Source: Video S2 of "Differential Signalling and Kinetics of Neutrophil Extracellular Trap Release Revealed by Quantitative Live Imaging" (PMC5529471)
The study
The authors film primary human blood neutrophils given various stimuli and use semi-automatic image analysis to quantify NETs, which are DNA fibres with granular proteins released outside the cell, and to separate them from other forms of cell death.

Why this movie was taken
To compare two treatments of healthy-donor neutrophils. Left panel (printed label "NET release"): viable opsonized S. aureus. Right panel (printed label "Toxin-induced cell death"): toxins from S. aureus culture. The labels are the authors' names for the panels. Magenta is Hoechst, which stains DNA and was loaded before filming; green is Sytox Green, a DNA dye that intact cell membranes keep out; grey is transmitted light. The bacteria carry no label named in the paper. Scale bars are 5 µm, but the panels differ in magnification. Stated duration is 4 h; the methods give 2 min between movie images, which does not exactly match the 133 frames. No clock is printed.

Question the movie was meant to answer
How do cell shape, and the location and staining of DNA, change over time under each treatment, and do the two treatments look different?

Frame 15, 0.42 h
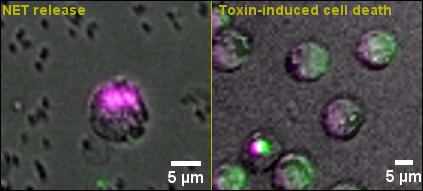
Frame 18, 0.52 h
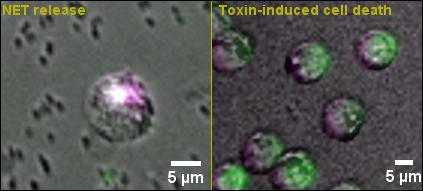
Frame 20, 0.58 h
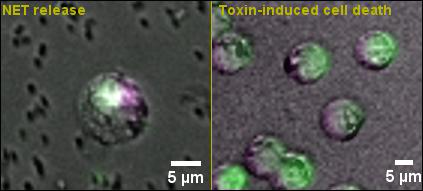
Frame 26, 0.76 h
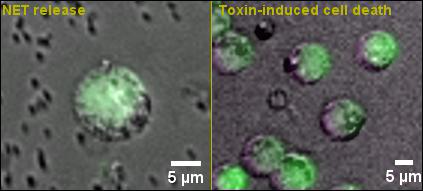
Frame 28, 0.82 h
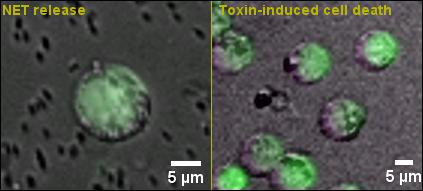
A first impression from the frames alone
The nucleus admits Sytox one part at a time, with a sharp internal border. Seen: between about 0.45 and 0.58 h one part of the nucleus changes from Hoechst to Hoechst plus Sytox, while the part beside it stays Hoechst-dominated behind a fairly sharp border. By 0.67 h the first part is almost only Sytox and already loosening, and the second is only then showing both dyes. The same sequence therefore seems to run twice with a lag of several minutes. Known: neutrophil nuclei are lobed, with lobes joined by thin bridges. Inference: plasma-membrane leakage alone should expose all lobes at nearly the same time, so a second barrier (lobe envelope or local chromatin compaction) may fail lobe by lobe. Channel misalignment is less likely because the border moves and the second part later converts.

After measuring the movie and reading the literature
One side of a dying nucleus stains first
In the one bacteria-exposed neutrophil filmed closely, a leak-indicating DNA dye lights up one part of the nucleus about 10 minutes before the other, but the film cannot tell lobes opening in turn from scarce dye spreading or stained DNA swelling.

The cause of this pattern cannot be settled from the film. There is one cell, in a compressed merged-colour movie, with no marker for the plasma membrane or nuclear envelope. The one further test that could be run, two steps against a graded spread, was nearly a tie.

What is seen: a neutrophil exposed to living S. aureus rounds up with its DNA at one pole. From frame 16 the membrane-excluded dye Sytox Green appears in the left part of that DNA while the right part stays Hoechst-dominated. After correction for field jitter, green half-rise moves from frame 16.3 to 21.5 across about 4 um, a lag of 9-10 minutes; Hoechst dominance retreats rightward and is gone by frame 23. This is not simply misaligned colours. A fixed offset is present in 4 of 4 tested cells of the neighbouring toxin panel, but it points the other way; no constant shift fits this cell, and late green stays within the cell outline.

The first reader added that the border is sharp and that the sequence runs twice. The border is about as wide as the nucleus's own blurred edge, and widens. Whether there are two events is undecided: graded and two-step models fit with R2 of 0.959 and 0.954 at realistic blur. Green also widens leftward past the old nuclear edge, which suggests swelling.

The inference of a second barrier assumes that plasma-membrane leakage would stain all lobes together. That is unsafe: Sytox was used at 4 nM, and scarce dye can be captured by the chromatin it meets first. Green jumps nearly fivefold when the cell later ruptures, suggesting unsaturated DNA. Against this simple account, green is nearly flat from frame 24 to 40, the first spot is not at the outer edge of the nucleus, and the green display offset drifts. Hoechst evidence is mixed: at the far right it rises with green, nearer the border it falls before green arrives.

Nearest published result: nuclear Sytox staining starting on the side of a membrane pore (PMC5574961). Local lamin tears and swelling are known in NET formation (PMC6138659). The source paper's four figures and its supplement do not show staining order within a nucleus.

My reading is scarce dye plus swelling, about 60%; parts opening in turn, about 18%. Registered fast z-stacks with a lamin marker at two Sytox doses would decide: a supply-limited lag should shrink with dose, a barrier lag should not.

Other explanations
(a) Parts of the nucleus opening one after another behind an envelope or chromatin barrier (first reader), about 18%. For: 9-10 min lag; two-step fit R2 0.954 versus 0.959 at 6 px blur; Hoechst shoulder at about x 122-136; lamin B1 surrounds single lobes and tears at one or more sites (PMC6138659). Against: right half-times keep drifting; growth is two-sided; lobes and envelope are not marked.
(b) One envelope tear on one side, with stained chromatin spilling over the other part in projection, about 15%. For: Hoechst at the far right does not fall as green arrives; one-sided lamin tears are published. Against: in band 126-134 Hoechst falls before green arrives, which overlay does not predict; not separable from swelling.
(c) Fixed channel offset as main cause, about 4%. For: 4 of 4 toxin cells tested have green to the right of Hoechst in all 16 fits, +4.6 to +16.7 px. Against: left cell has green to the LEFT and no constant shift. Caveat: toxin fits also drift (topR 7 to 17 px) and their R2 (0.73-0.97) overlaps the left cell's (0.68-0.97 over f16-24), so the fit alone is not decisive; the outline check adds to it.
(d) Focus change, bleaching or display rescaling as main cause, about 3%; all may contribute to Hoechst loss.

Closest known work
Nearest: PMC5574961 (opened, passages). Sytox Green entering at an ultrasound-made pore stains the nucleus first on the pore side, then evenly over minutes; binding sites unsaturated. Same: side-first nuclear staining. Differs: tumour cells, 2 uM dye in that experiment, known pore site.
PMC6138659 (opened, passages): PMA NETosis; lamin B1 around lobes tears at one or more sites at the start of isotropic chromatin swelling. Same: local envelope failure, swelling. Differs: no order of impermeant-dye entry in the passages read.
PMC10418979 (opened, passages): lobes fuse into one swollen nucleus. Dye order not found in the passages read.
PMC7132277 could not be opened; PMC11384698 seen only in search.
Left as new: one bacteria-exposed neutrophil with a 9-10 min side-to-side lag in Sytox staining.

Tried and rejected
Fixed channel offset as full explanation: rejected for the left cell, while the same fit finds one in 4 of 4 toxin cells. Field jitter: found and corrected. My own earlier claim that staining was graded and not two-step: withdrawn after the model control. Constant display scaling: not supported, green background offset drifts. Repeat in S1, S3, S4: not testable. First drift script failed and was rerun. Searches 27-29, 34, 35, 38 showed no lobe-by-lobe Sytox report in titles or openings; a limited open-access search.

